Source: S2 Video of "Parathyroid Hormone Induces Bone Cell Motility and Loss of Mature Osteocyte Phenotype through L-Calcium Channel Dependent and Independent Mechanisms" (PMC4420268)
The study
The authors treat mouse bone cells that mature from osteoblasts towards osteocytes with parathyroid hormone (PTH), and examine gene expression, cell shape, cell movement and the signalling involved.

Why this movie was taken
To test the role of the membrane protein E11/gp38 (podoplanin) in the response to PTH. Primary cells from calvaria of 5-day-old mice were differentiated for 21 days, then both cultures received 50 nM PTH 1–34; there is no untreated panel. Left: Dmp1-GFP cells with normal E11. Right: Dmp1-GFP cells homozygous for a floxed, hypomorphic E11 allele, with negligible E11. Green is GFP driven by the 8 kb Dmp1 promoter, marking cells entering the osteocyte lineage; other cells are not visible. Widefield epifluorescence, 10x objective, best focus from 5–7 planes, one frame every 30 min, clock 0 to 69.5 h. Scale bar 100 µm. Dmp1-GFP movies were intensity-normalised and registered, so brightness over time is not quantitative.

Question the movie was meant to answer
How do the shape and movement of GFP-positive cells behave under PTH, and does this depend on E11?

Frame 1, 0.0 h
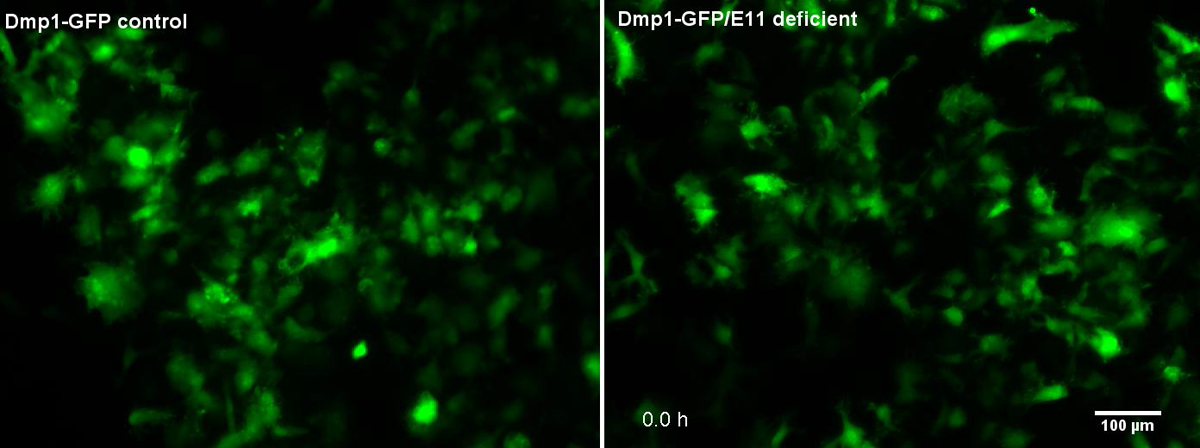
These cultures model the step at which bone-forming osteoblasts become osteocytes, cells that normally sit in mineralised matrix and contact one another through dendrites. After 21 days, calvarial cells have laid down matrix, and those entering the osteocyte lineage have switched on the Dmp1 promoter and fill with GFP. Unlabelled osteoblasts and less mature cells probably occupy much of the dark space between them.

In other work, PTH acts through the receptor PTH1R, largely via Gs, cAMP and PKA, and can reorganise actin and lower mature osteocyte gene expression. E11, an early osteocyte membrane protein, links through ERM proteins to cortical actin and RhoA signalling and supports dendrite growth. The experiment therefore asks whether PTH needs E11 to change cell shape and movement.

At the start, control cells are mostly broad or polygonal and packed in patches, and several carry a fringe of short, spiky processes, as expected of cells partway to osteocytes. E11-deficient cells have also activated Dmp1, so this commitment does not require normal E11. They too include spiky cells, along with some elongated and branched ones, so a lack of E11 has not abolished protrusions. Cells blurred out of focus probably lie at other depths in the layer. Movement cannot yet be judged.

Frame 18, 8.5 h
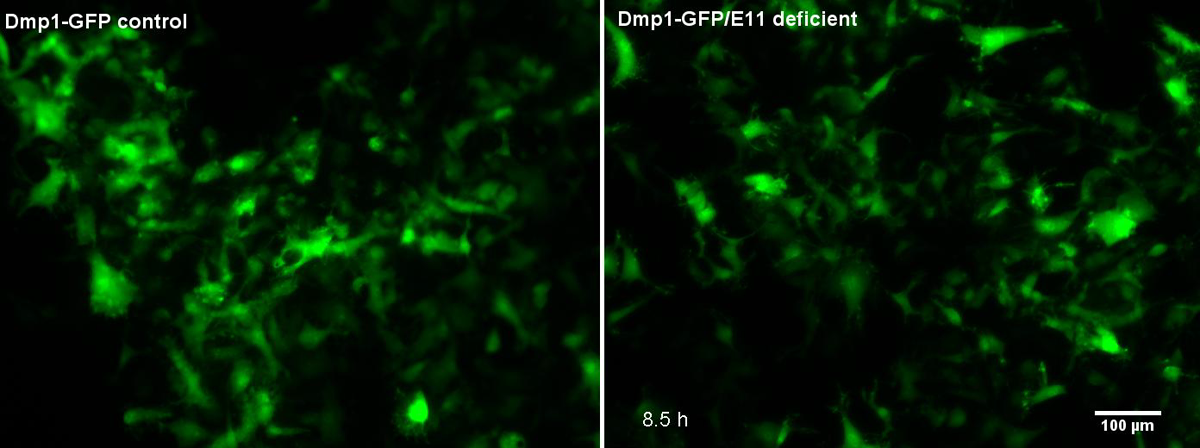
Over these 8.5 h, control cells remodel their shape more than they travel. A broad cell edged with short spikes stays nearly round until about 3 h, then draws in to a tapered, roughly triangular body by 5.5 h and remains close to its starting site. Nearby, compact cells give way to long, narrow ones, most clearly from 5.5 to 8.5 h, as if short protrusions all round were being replaced by a few dominant extensions along one axis.

Known PTH1R–cAMP signalling begins within minutes, so this slower change probably needs sustained actin and adhesion remodelling, perhaps with new gene expression. Without an untreated culture, it cannot be assigned to PTH alone.

E11-deficient cells also become slimmer and more angular in places, but several bright, spiky cells barely move or change outline. Normal E11 is therefore not essential for all reshaping, though the response may be weaker. Sharper focus could exaggerate some thin processes, but not the tapering of the broad cell.

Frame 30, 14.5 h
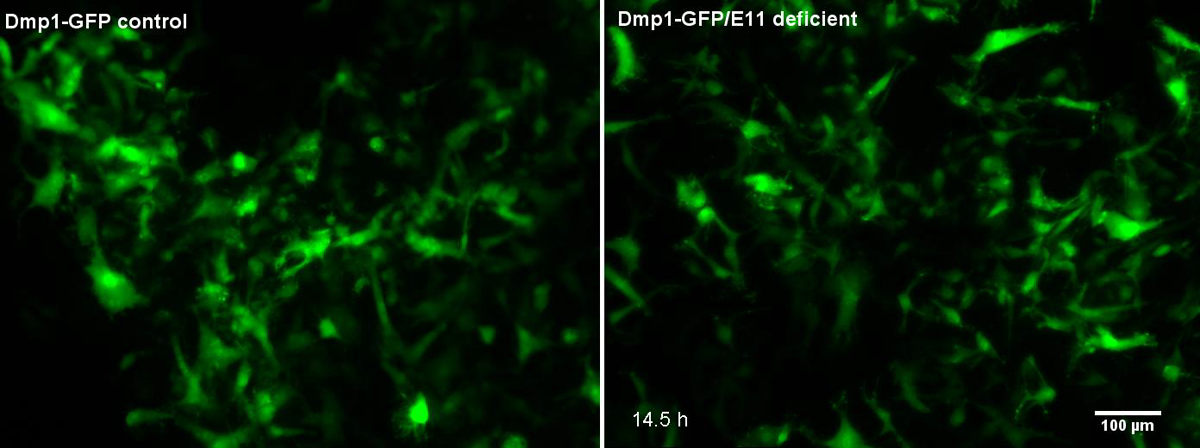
Control cells now add real movement to reshaping. One slender cell, stretched out until about 10.5 h, pulls in its trailing end between 11.5 and 13.5 h and gathers into a triangular body tens of micrometres along its own axis. That sequence fits a crawling cycle, in which front adhesions hold while myosin contraction and adhesion release bring up the rear. Elsewhere a long, straight extension becomes prominent from about 10.5 h. Motility is uneven: a knobbly cell and a bright spiky one nearby stay put, probably because adhesion, matrix embedding or maturity differs.

E11-deficient cells also reshape. A broad, bright cell that had kept its spiky outline narrows into a tapered spindle, mainly after 11.5 h, and a compact spiky neighbour gives way to curved, elongated forms, while another spiky cell hardly changes. This weakens my earlier suggestion of a reduced response: some E11-deficient cells may simply respond later. Normal E11 levels are evidently not required for this spindle transition, though PTH's contribution remains untested here.

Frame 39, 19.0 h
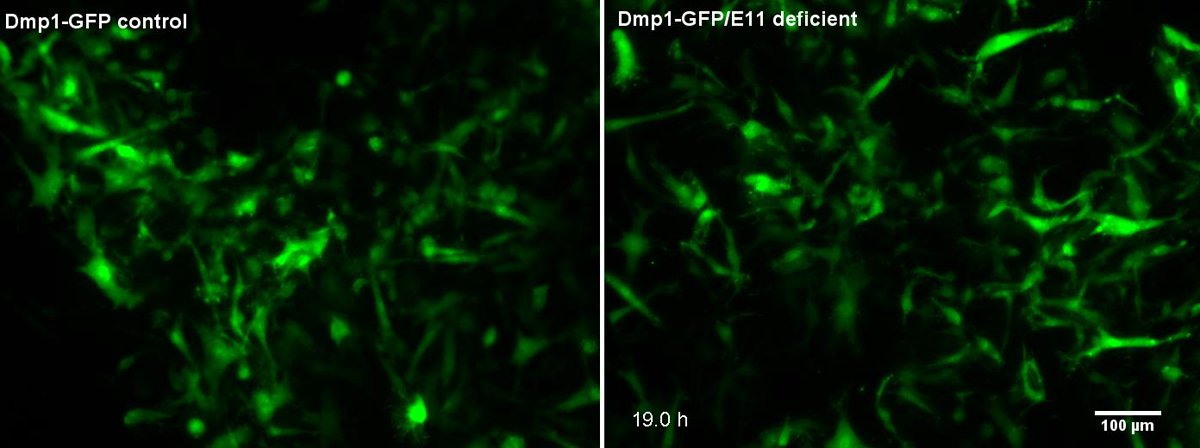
Control cells now crowd together as well as elongate. A cell whose arms encircle a gap keeps that shape until about 17 h, while its elongated neighbour draws in alongside it. From 17.5 to 19 h their outlines become inseparable and the gap closes, leaving one broad, spiky mass. Contraction and overlap, perhaps with new adhesion, are likelier than fusion, but widefield images cannot resolve the boundary. Close by, a compact cell stretches into a slender spindle, mainly after 17 h, so elongation and gathering-in coexist. A thin cell near the upper edge has given way to a round one by 19 h; mitosis, detachment or death could explain it.

E11-deficient cells keep remodelling too. The cell that had tapered into a spindle draws out further into a thin body with a forked end, and curved neighbours lengthen, while a bright spiky cell stays put. This strengthens the view that normal E11 is dispensable for elongation. These cells mostly extend around fixed positions, so any E11 dependence may lie in travel, which needs tracking.

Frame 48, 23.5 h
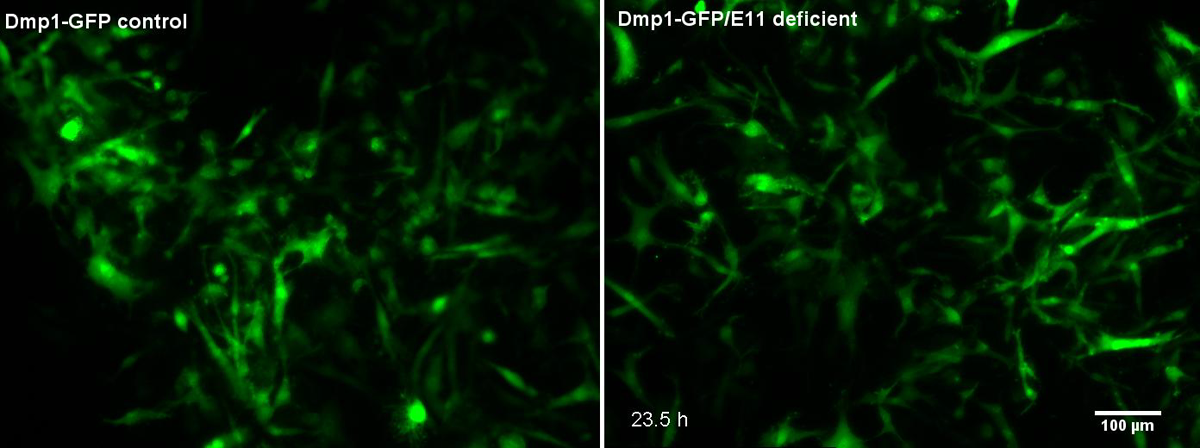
Control cells are now letting go of their surroundings as well as stretching. A broad cell in the dense patch, still spread at 22 h, has become a compact ball by 23 h; another rounds up by 22 h and stays so. A third, round by 20 h, appears to shift about 150 µm by 23.5 h, so it is probably only weakly attached, crawling in a rounded form or drifting. Mitosis or early death could also explain rounding. The ball seen at 19 h near the upper edge is already two bodies by 19.5 h, and by 20 h these are dimmer, spread and similar in size; they then part and one draws out into a spindle. Rounding for less than an hour followed by two spread cells fits mitosis better than death, although a dim neighbour already lay beside the ball and could be one of the two. Elsewhere a short cell thins into a spindle from 21 to 23 h.

The gap in the crowded mass reopens as a long cell draws out beside it, further evidence against fusion.

E11-deficient cells mainly continue elongating: a looped cell closes its gap and narrows, mostly after 22 h, while a bright spiky cell holds its place. Comparable rounding is not obvious there, but a few cells cannot establish E11 dependence.

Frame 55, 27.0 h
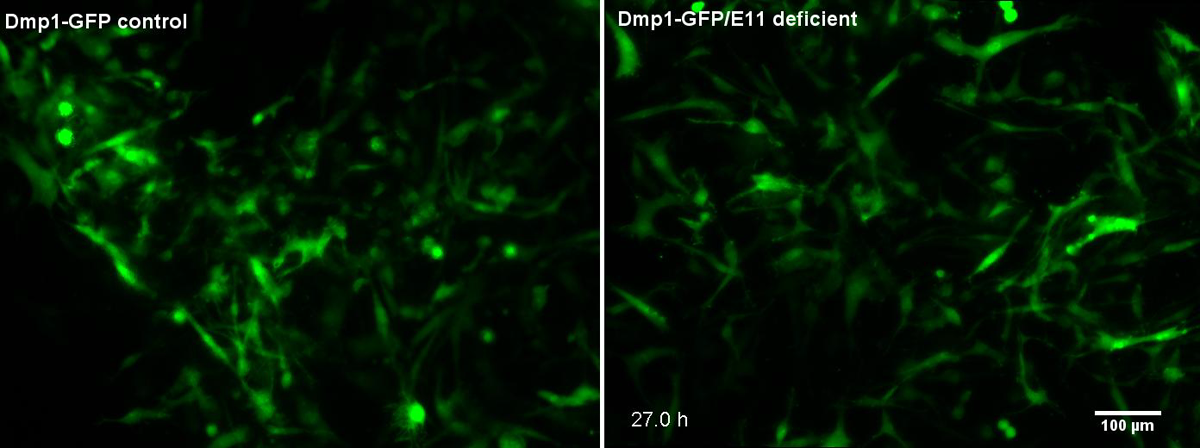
Some GFP-positive cells are probably dividing, alongside continued elongation. In the dense control patch, a rounded cell becomes two-lobed at 24 h and is a pair of separate round bodies by 25 h. The two are nearly equal, each about 0.6 of the parent ball's area, as expected if a sphere halves its volume, so mitosis fits better than two overlapping rounded cells moving apart. Neither has respread by 27 h, so weak adhesion or early death remains possible. Division would be notable: in differentiating calvarial cultures none of 103 Dmp1-Cre-marked cells arose by division (PMC6759523), so these Dmp1-expressing cells would still be short of the post-mitotic state.

At the patch edge, a broad control cell stays spread until 24.5 h, tapers by 25 h and is a spindle well over 100 µm long by 27 h, probably as its side adhesions release and contractile actin aligns along one axis.

E11-deficient cells also form paired round bodies. Near the lower edge one elongated cell shortens and rounds by 25.5 h, is two bodies by 26 h and two balls by 27 h; another pair is present at the upper edge by 25.5 h. This corrects my suggestion that rounding was mainly a control behaviour. A branched E11-deficient cell area also gives way to a tapered spindle by 26.5 h.

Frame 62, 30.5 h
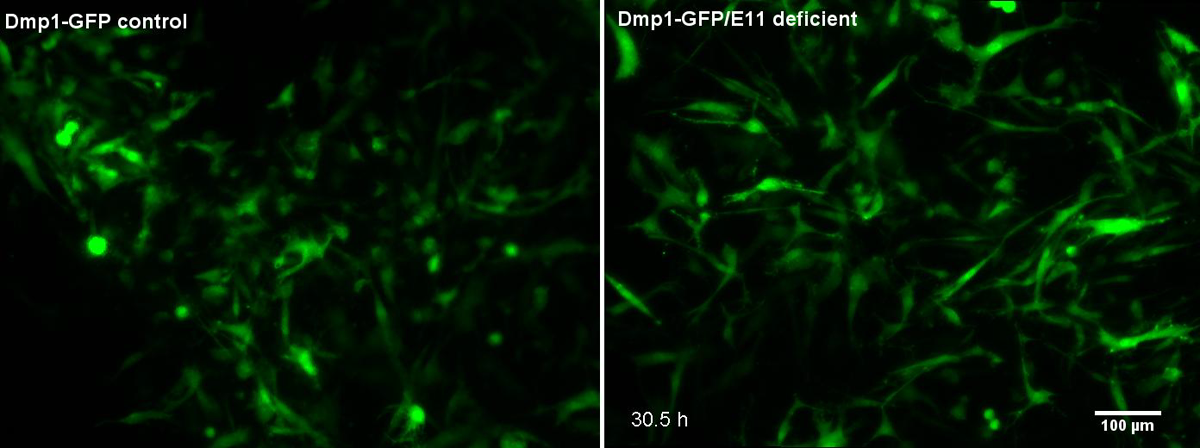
Elongation turns out to be reversible. The control spindle at the patch edge, drawn out by 27 h, swells centrally at 27.5 h, shortens toward that bulge at 28 h and is nearly round by 29 h, then stays a compact ball. Both ends pulling in suggests adhesion loss with actomyosin contraction; mitotic entry, detachment or early death could also produce it, and no division follows yet.

Another elongated control cell travels about 150 µm through the crowded region in 3.5 h while staying stretched, showing sustained crawling at roughly 40 µm/h.

The paired control bodies remain round over 5 h after separating and touch again by 30.5 h, and E11-deficient pairs also fail to respread. Daughter cells usually flatten sooner than this, so these are probably poorly attached and could be dying, although their equal halves still fit a division. One E11-deficient cell is a ball only at 29.5 h, with spread shapes in its place by 30 h, so not all rounding there lasts.

A bright, spiky E11-deficient cell that had barely changed since 0 h now tapers into a spindle, mainly from 28 to 29.5 h, and a second, compact bright cell draws out by 30.5 h. Late elongation without normal E11 therefore extends to a cell that had looked unresponsive.

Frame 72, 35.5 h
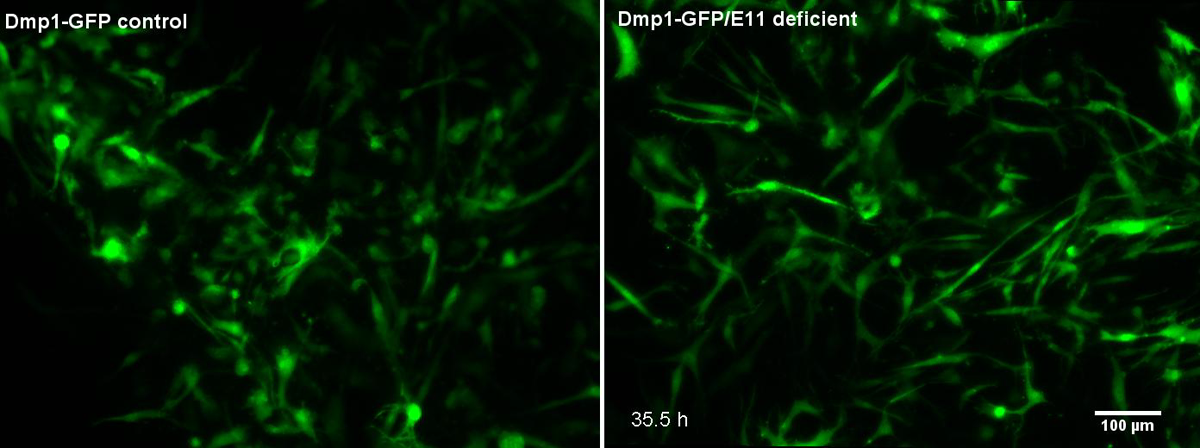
Rounding can also reverse. The control cell that collapsed from a spindle into a ball by 29 h stays round and drifts a few tens of micrometres, becomes slightly oval by 34 h, then sends short, pointed protrusions onto its surroundings between 34.5 and 35.5 h. One of the paired control bodies also flattens into an irregular, spread shape between 32 and 32.5 h, some 7 h after the split, while its partner stays round. Respreading argues against death and, for the single ball with more than 5 h spent round and no division seen, against ordinary mitosis. These cells probably lost adhesion and are rebuilding integrin contacts and actin protrusions.

Nearby, a slender control cell shortens after 32 h and gathers against the ring-shaped cell, where several arms fan out by 35.5 h, so contraction and extension still alternate.

E11-deficient pairs change too. At the upper edge the pair gives way to a tapered outline with a process by 33.5 h, and near the lower edge one ball is left by 35.5 h beside a dim, fan-shaped body, probably its partner starting to spread. A slender cell is replaced by a new ball at 34.5 h, and a tapered cell draws one end into a longer, thin process, mainly after 33 h. Elongation, rounding and probably respreading therefore do not require normal E11.

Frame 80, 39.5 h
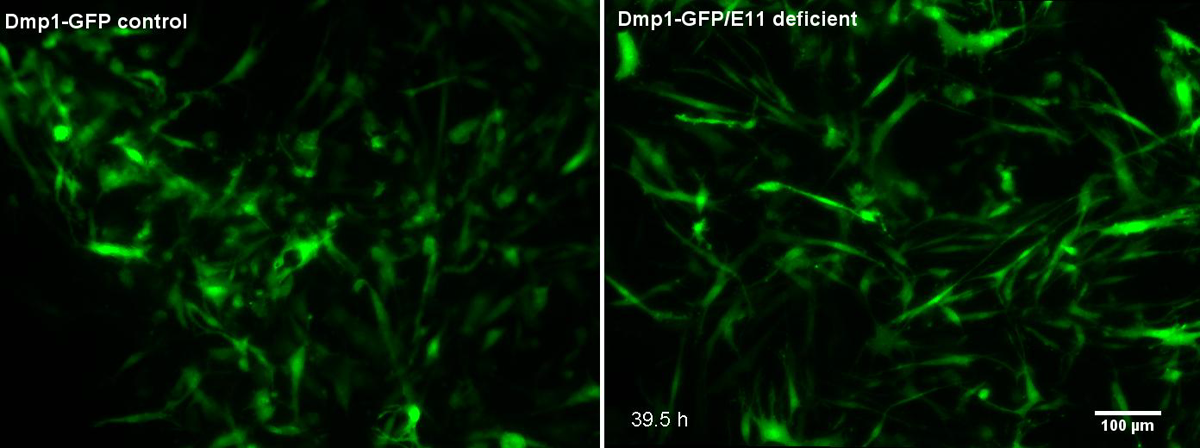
Control cells complete the cycle from spindle to ball and back. The cell that began respreading at 35.5 h is oval by 36 h, tapered by 37 h and a slim rod by 39.5 h. A second ball flattens between 36 and 37 h, confirming that rounding can be reversible loss of adhesion rather than death. The dark centres in the brightest control cells at 37.5 h are probably signal overflow, not vacuoles.

Travel is also faster here. A bright control cell appears to move about 200 µm along a strand of neighbours between 36 and 38 h, then settles as a triangle over another cell by 39 h. It may be using them as a guide, though half-hour sampling leaves its identity uncertain. Another stretches until 37.5 h, then shortens by 39 h, probably by pulling in its rear.

E11-deficient cells reverse their rounding as well. The ball formed by 34.5 h stays round until 37.5 h, tapers at 38 h, is a small spread cell by 38.5 h and is elongated by 39 h, so re-attachment does not need normal E11. A looped cell near the lower edge gathers into a compact body with upright, finger-like processes by 39.5 h, so new protrusions do not either.

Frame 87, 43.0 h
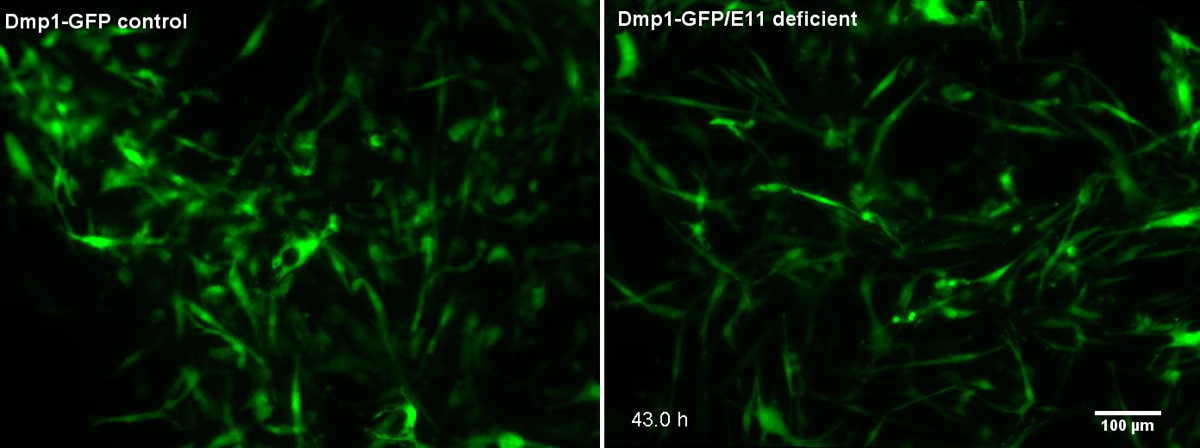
Control cells keep re-attaching and repositioning. A ball in the dense patch stays round until 40.5 h, then has an irregular, spread outline by 41 h, another case of rounding that reverses through renewed adhesion. Nearby, the bright rod-shaped cell lengthens until about 41 h. By 42 h its cytoplasm has gathered toward one end, leaving a thin process behind, and by 43 h it tapers at both ends. The cell probably extends first, then contracts its actomyosin to pull the body toward its leading adhesions. A spindle also slides along the patch margin after 41 h.

An E11-deficient cell now clearly travels. A bright spindle crawls about 120 µm along its own axis from 39.5 to 42 h, nearly 50 µm/h. Cells marked by Dmp1-Cre in mineralising calvarial cultures average 0.7 µm/h (PMC6759523), although one fast cell cannot be compared with a population. By 42.5 h a ball sits at its leading end, probably the same cell rounded up, and gives way to uneven pieces by 43 h. Close by, another spindle contracts at 41.5 h into small bright bodies by 42 h. Fragmentation suggests death with blebbing, though division or overlap remains possible. An older round body, unchanged to 42.5 h, is flat and elongated by 43 h, a respreading without normal E11. Another cell pulls in an end and becomes short and forked, so rear retraction does not require it either.

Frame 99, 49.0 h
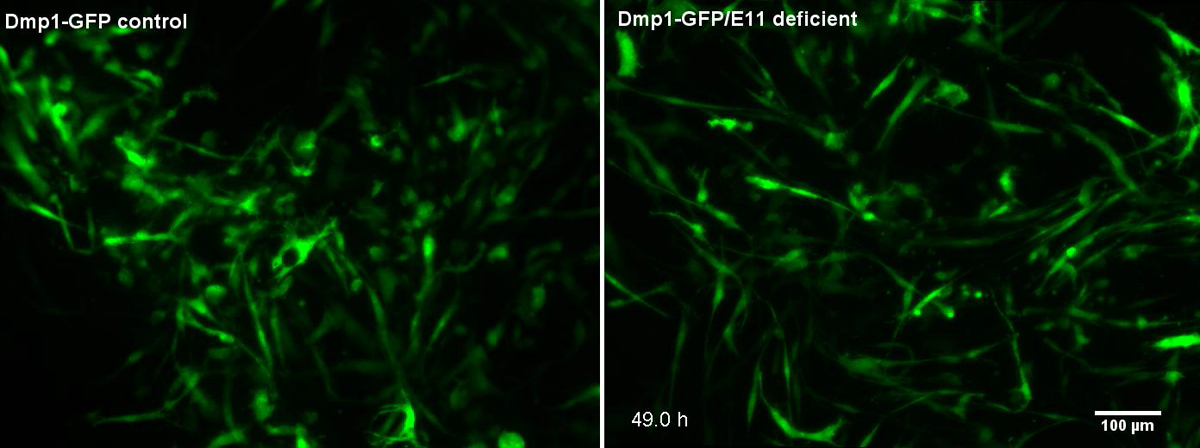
Control cells at the patch margin separate after a long stretch. The tapered cell lengthens into an arc by 44 h, but from 45 to 46 h its signal resolves into a spindle and a compact body joined by a thin strand, which thins and is hardly visible by 49 h. Two overlapping cells pulling apart is likeliest, so I may have read two cells as one earlier; division without rounding is less likely. The compact body then aligns with a rod-shaped neighbour.

Deeper in the patch, a ball forms by 45 h, with a second bright body beside it at 46 h; by 47 h an elongated, tailed shape replaces them, probably by respreading. A branched cell nearby instead breaks into dim beads from 46 h, suggesting death.

E11-deficient cells still remodel. The ball that had flattened at 43 h is a long, thin streak by 43.5 to 44 h, so its re-attachment went on to elongation. Another cell draws out into a crescent by 45 h, and a broad cell gathers by 47 h, then flattens by 48 h. Contraction and re-spreading thus alternate here too. Some of the scattered small bodies persist, favouring death over division.

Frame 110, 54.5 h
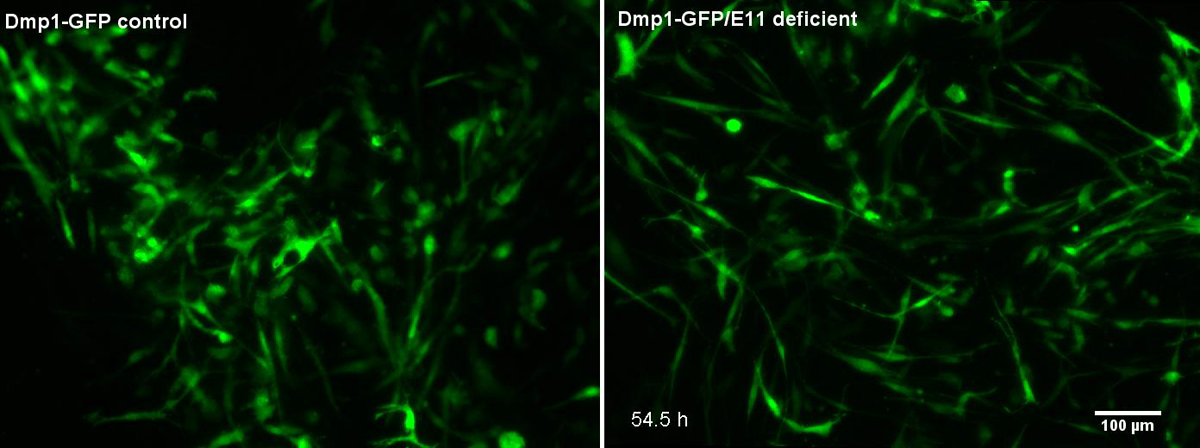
Control cells at the patch margin now show both death and continued remodelling. The bright rod-shaped cell stays straight until 50 h, but by 51 h it has broken into bright, beaded lobes. These shift in place through 54.5 h without spreading again, so apoptosis with caspase-driven blebbing is likelier than the reversible rounding seen earlier; overlapping cells could add to the cluster. Beside it, a thin strand bridging two slender cells is lost between 52.5 and 53.5 h, while one of them fills out into a spindle, probably by drawing cytoplasm into its body. Another control cell pulls in a long process, mostly after 51 h.

E11-deficient cells contract too. An irregular, lobed cell gathers into a tailed body by 51 h and a smooth ball by 54.5 h, and a broad spiky cell is compact by 52.5 h. Another is a ball only around 50 to 50.5 h and an irregular, flatter body by 51.5 h, probably a brief rounding that reverses. Normal E11 is therefore not needed for retraction; whether the two newly compacted cells respread remains open. Several of the scattered small bodies have gone, consistent with debris detaching or being cleared.

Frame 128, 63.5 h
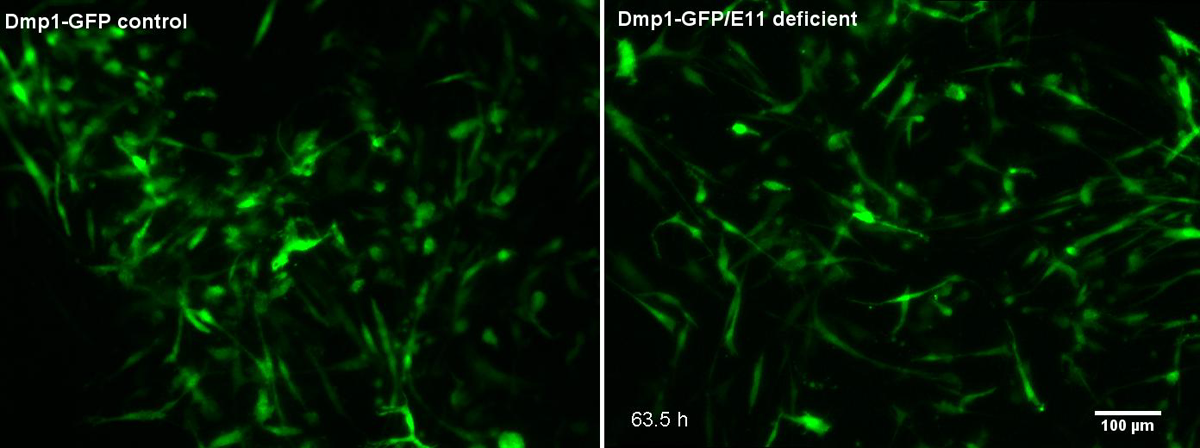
E11-deficient cells keep crawling in this interval. A long spindle shifts its body roughly 80 µm along its axis, sends a thin, beaded process ahead by 59 h, and gathers next to a neighbour by 63.5 h. The strand to the smaller body behind it thins and is lost, so two joined or overlapping cells probably separated. Below, a crescent-shaped cell pulls in its upper arm from about 56 to 59 h and is compact by 62 h. Both fit adhesion release and actomyosin pulling the rear forward, so travel is not abolished without normal E11.

A long-standing E11-deficient ball becomes slightly pointed by 62 h and has a short, tapered protrusion by 63.5 h, probably the start of re-attachment, though it has not yet spread.

In control, the ring-shaped cell keeps its gap until about 60 h, but the gap then opens rather than fills. The thinner arm bounding it narrows to a thread by 61 h and is lost by about 62.5 h, through retraction or breakage, leaving a jagged mass with an open notch. The blebbed fragments at the patch margin fade from view, supporting death and clearance.

